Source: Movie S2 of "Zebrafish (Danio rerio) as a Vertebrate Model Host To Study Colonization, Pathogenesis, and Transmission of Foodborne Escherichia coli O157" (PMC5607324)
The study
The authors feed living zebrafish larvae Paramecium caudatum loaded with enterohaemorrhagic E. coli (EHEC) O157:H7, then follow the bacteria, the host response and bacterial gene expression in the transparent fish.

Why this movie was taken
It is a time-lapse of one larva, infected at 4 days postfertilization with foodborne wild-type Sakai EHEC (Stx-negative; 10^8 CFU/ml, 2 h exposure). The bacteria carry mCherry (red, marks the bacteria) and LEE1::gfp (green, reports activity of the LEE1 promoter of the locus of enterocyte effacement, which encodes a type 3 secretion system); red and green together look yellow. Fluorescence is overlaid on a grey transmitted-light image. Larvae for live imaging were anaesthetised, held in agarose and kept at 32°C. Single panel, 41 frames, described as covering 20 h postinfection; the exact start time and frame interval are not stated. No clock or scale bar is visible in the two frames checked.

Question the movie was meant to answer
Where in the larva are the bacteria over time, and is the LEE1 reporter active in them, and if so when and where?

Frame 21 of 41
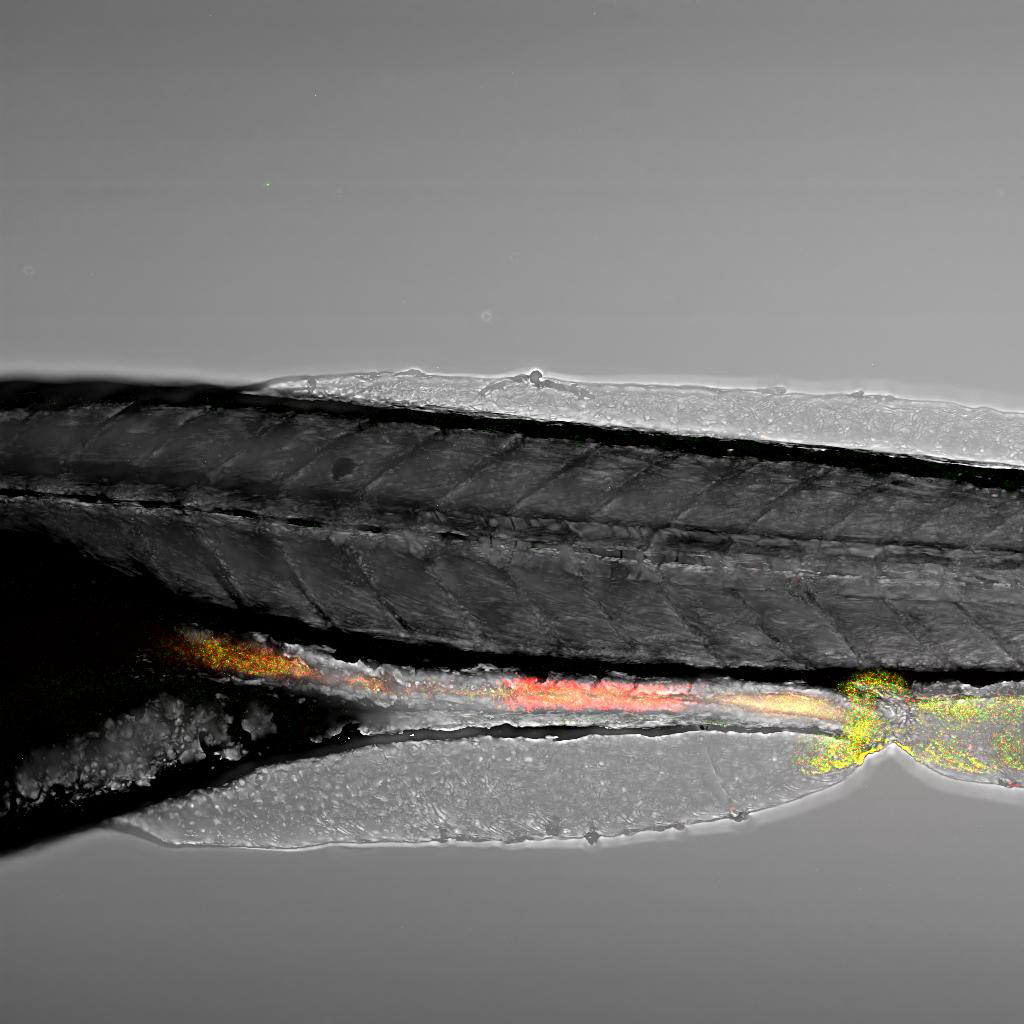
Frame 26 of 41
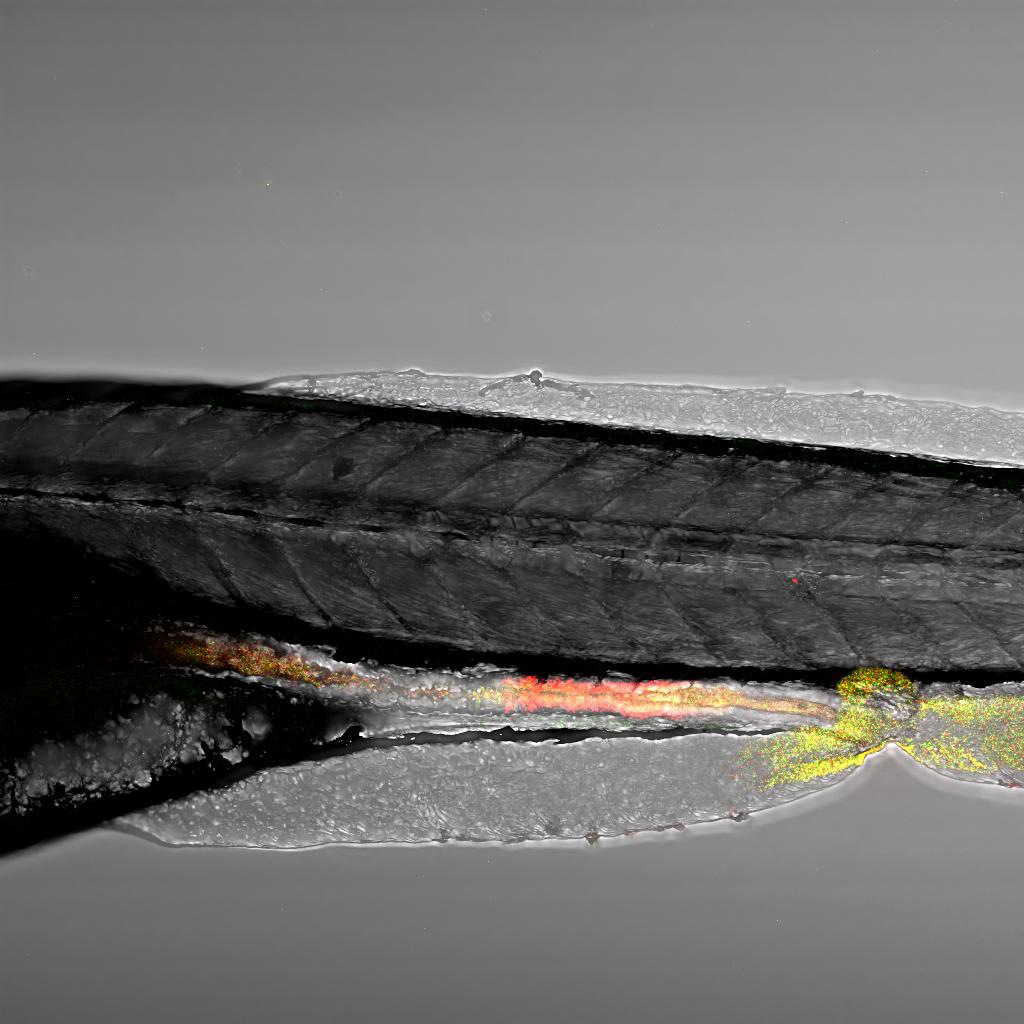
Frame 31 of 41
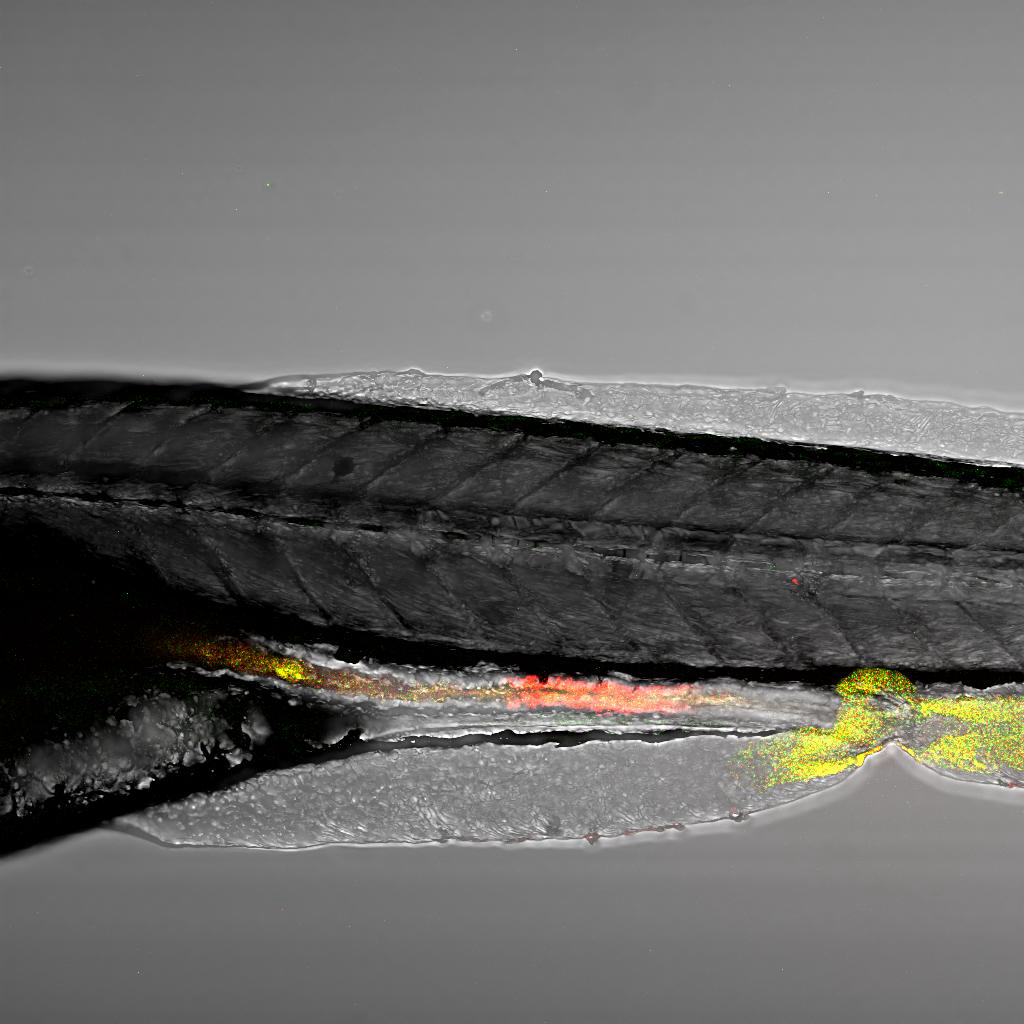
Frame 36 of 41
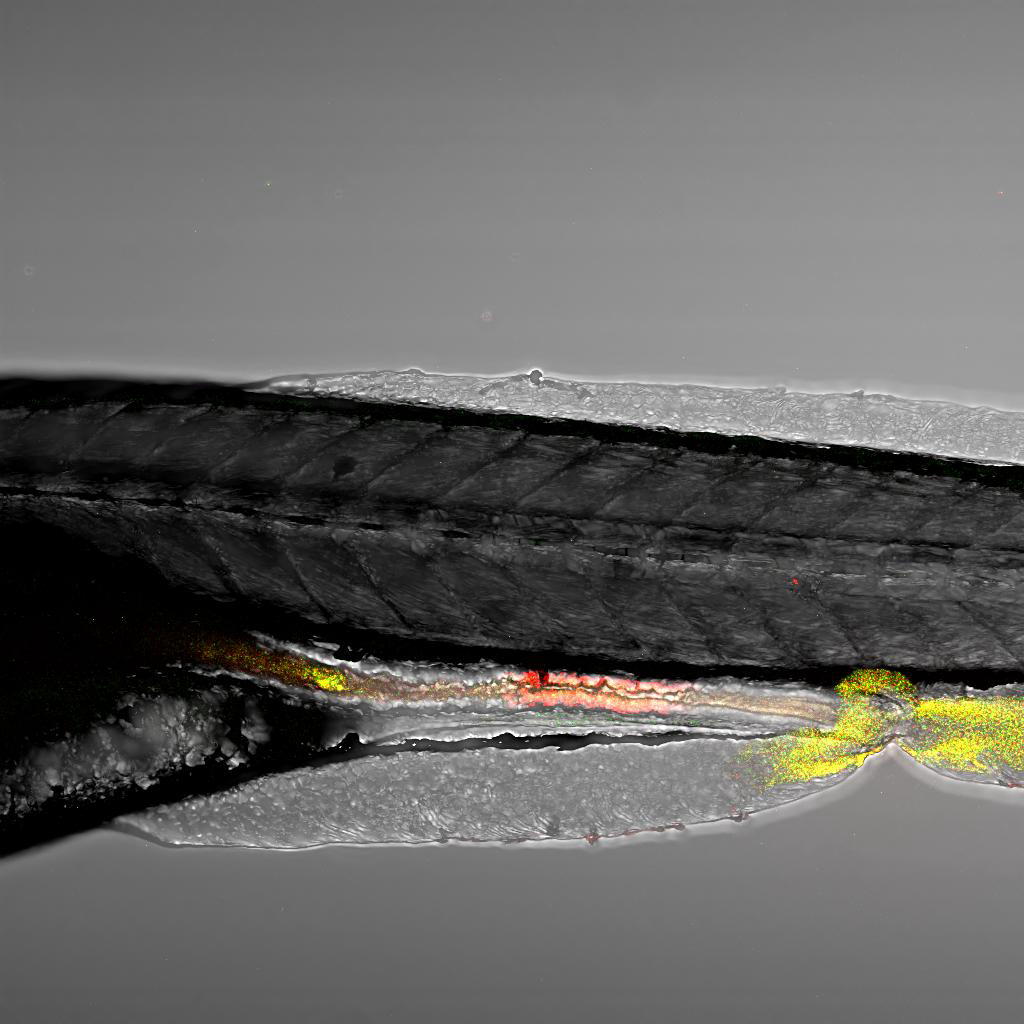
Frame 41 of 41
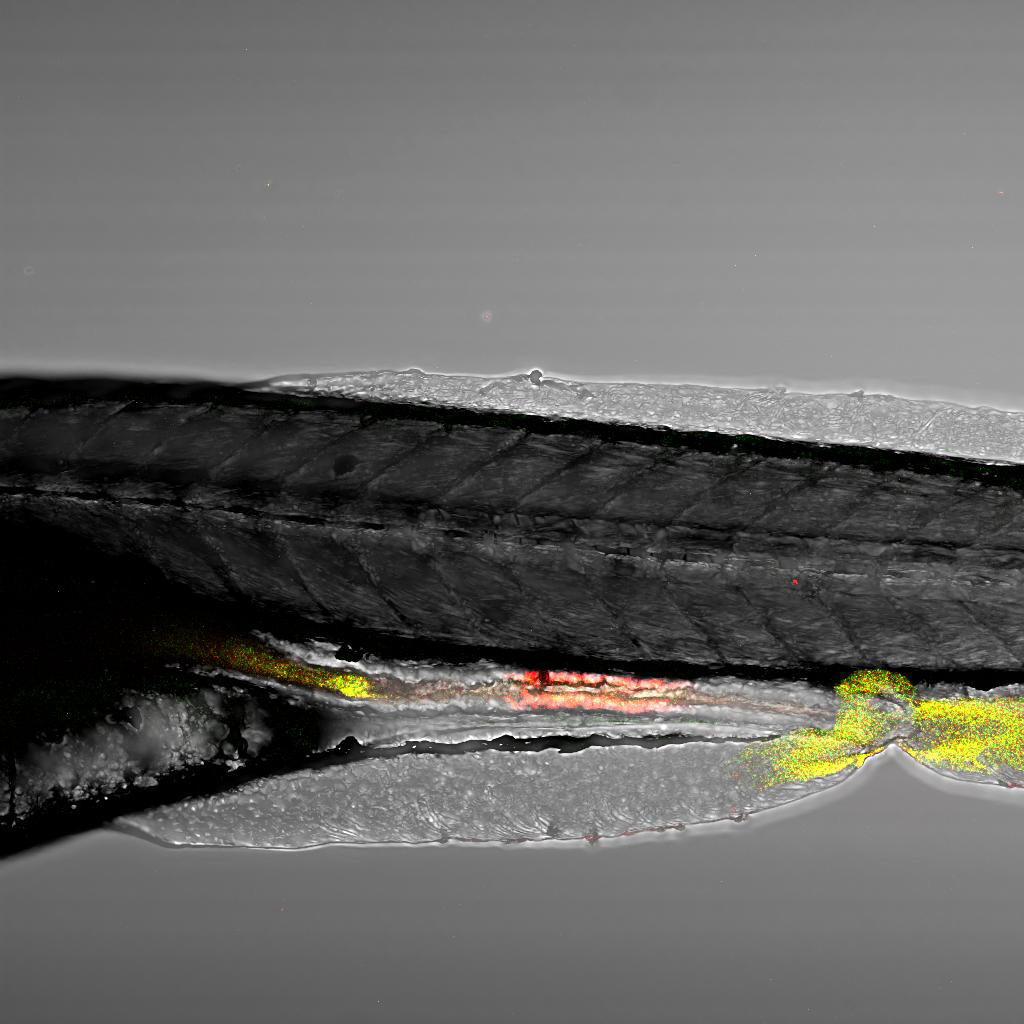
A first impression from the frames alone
A compact GFP-rich bacterial clump forms and travels as a unit. Seen: diffuse double-positive contents give way to a compact, unusually GFP-rich clump that moves tailward, dims in both channels at frame 35, recovers and ends larger. Known: some gut bacteria form luminal aggregates that gut motility transports. Inference: EHEC may aggregate in mucus and concentrate or induce LEE1-expressing cells there; gathering of already GFP-positive cells would look the same.

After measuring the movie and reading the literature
Green-glowing bacterial plug creeps down fish gut
In the single infected zebrafish larva filmed, gut E. coli gathered once into a compact plug with a bright green virulence-reporter signal, which crept tailward from about the time the gut contents were stirred less.

What could not be tested comes first: this is 1 clump in 1 larva, the only other movie cannot show it, and no control separates reporter induction from gathering of cells that were already green.

What is seen is firm. Through frame 28 the anterior gut contents are diffuse and shift between frames, with faint green-rich patches that come and go. After a weak precursor at frame 29, a compact focus bright in both channels stands out at frame 30 (green peak 173 against at most 120 before) and ends larger, 372 px to 741 and 622 px in the last two frames. It moves tailward in 9 of 11 steps, about 80 px in all, past a ventral wall that stays within 0.6 px. At frame 35 both channels dim and the focus steps back about 8 px before recovering, while mid-gut and vent signals hold. The dip is local; a contraction is possible but was not seen directly.

The clump appears as stirring declines. Frame-to-frame change in luminal fluorescence falls in all 5 gut regions measured, each with its best break at step 29-30. The transmitted image supports this only weakly, and coincidence does not give cause. A dark front moves with the clump, suggesting the cap of a denser column, but it agrees in direction in only 8 of 11 steps and image encoding may contribute.

The claim of unusual green needs narrowing. In unclipped pixels the clump's green/red ratio starts at 0.84-0.89; brief earlier patches reached 0.83, and vent material is as green. Gathering of already positive bacteria can explain that start. It does not explain the later climb to 0.90-0.99, nor the rise from 0.60 to 0.81 in contents outside the clump. That rise speaks against gathering alone, and against an effect confined to the clump. Reporter induction, accumulation of stable GFP or some autofluorescence could add to it; wild-type promoterless controls are nearly dark, though a mutant control shows faint diffuse green.

The source paper reports LEE1 induction, mid-gut persistence and faecal matter, but no clump in the text or figures viewed. The nearest opened paper, PMC13248669, already reports green foregut hotspots, green expelled matter and expulsion in bursts. Luminal bacterial clusters carried by the gut are known. What remains new is a single tracked example and its timing with reduced stirring. Mucus, adhesion and local virulence induction are untested.

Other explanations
1. LEE1 induction, GFP build-up or growth within the plug as main cause (about 22%). For: ratio rises after formation, while the mid-gut segment is nearly flat (red 505 to 512, green 142 to 150, frames 27-41), so it is not a global display change. Against: contents outside the clump rise too; stable GFP and no control. It may well operate after gathering.
2. Autofluorescent food, bile or dying tissue (about 10%). For: yellow in both channels; larva darkens (muscle grey 82 to 45); promoterless controls show faint diffuse anterior green in Delta-tolA U9 (Fig 4D) and in Fig 5D. Against: wild-type U9 shows almost none (Fig 4B); the speckle is continuous with bacterial contents. Controls are single time points.
3. Optical or display effect (about 8%): leaving a dark region, depth, clipping. For: the background gets clearer along its path; 4-21% of clump pixels are clipped in green outside frame 35. Against: contrast persists in unclipped pixels and at matched red brightness (0.96 vs 0.59); the focus is sharp at frame 30.
4. Wall-fixed colony carried by tissue drift: rejected.

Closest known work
Nearest: PMC13248669 (2026, opened). Same: EHEC mCherry with ler (LEE1) GFP reporter in larvae fed paramecia; GFP hotspots in foregut and rectal/expelled matter, low GFP in colonized mid-gut, non-adherent EHEC expelled in bursts; it also cites work that peristalsis reduces aggregation. Differs: in the passages read, no single clump is tracked forming and advancing; in dysmotile fish GFP is lower and density-driven. Left as new: one clump's formation, its slow transport, and its timing with reduced stirring.
PMC8514234 (opened by search terms): gut bacterial clusters grow, merge in mixing and are expelled; other strains, no LEE reporter.
PMC4961409 (opened by search terms): Aeromonas populations purged from larval gut.
PMC8821699 (opened by search terms): bolus transport by peristalsis.
Not opened: PMC13229379, PMC7112236, PMC10998401. PMC6815146 unavailable.

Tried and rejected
Fish drift (about 0.2 px/frame) and global exposure or bleaching at frame 35: rejected. Clipping as sole source of the colour: rejected with unclipped pixels. 'Uniquely green clump': rejected, earlier patches (0.83) and vent material are similar. Steady ratio rise through the whole movie: not found in frames 1-29 (rho=0.07, p=0.72; it rose to about 0.6 by frames 8-10 and fell back); rise only in frames 29-41. Compositing effect on the blue channel: not excluded. First window cut the gut at y=660 and was redone. Growth rate and real speed not estimated: frame interval unstated, no scale bar.

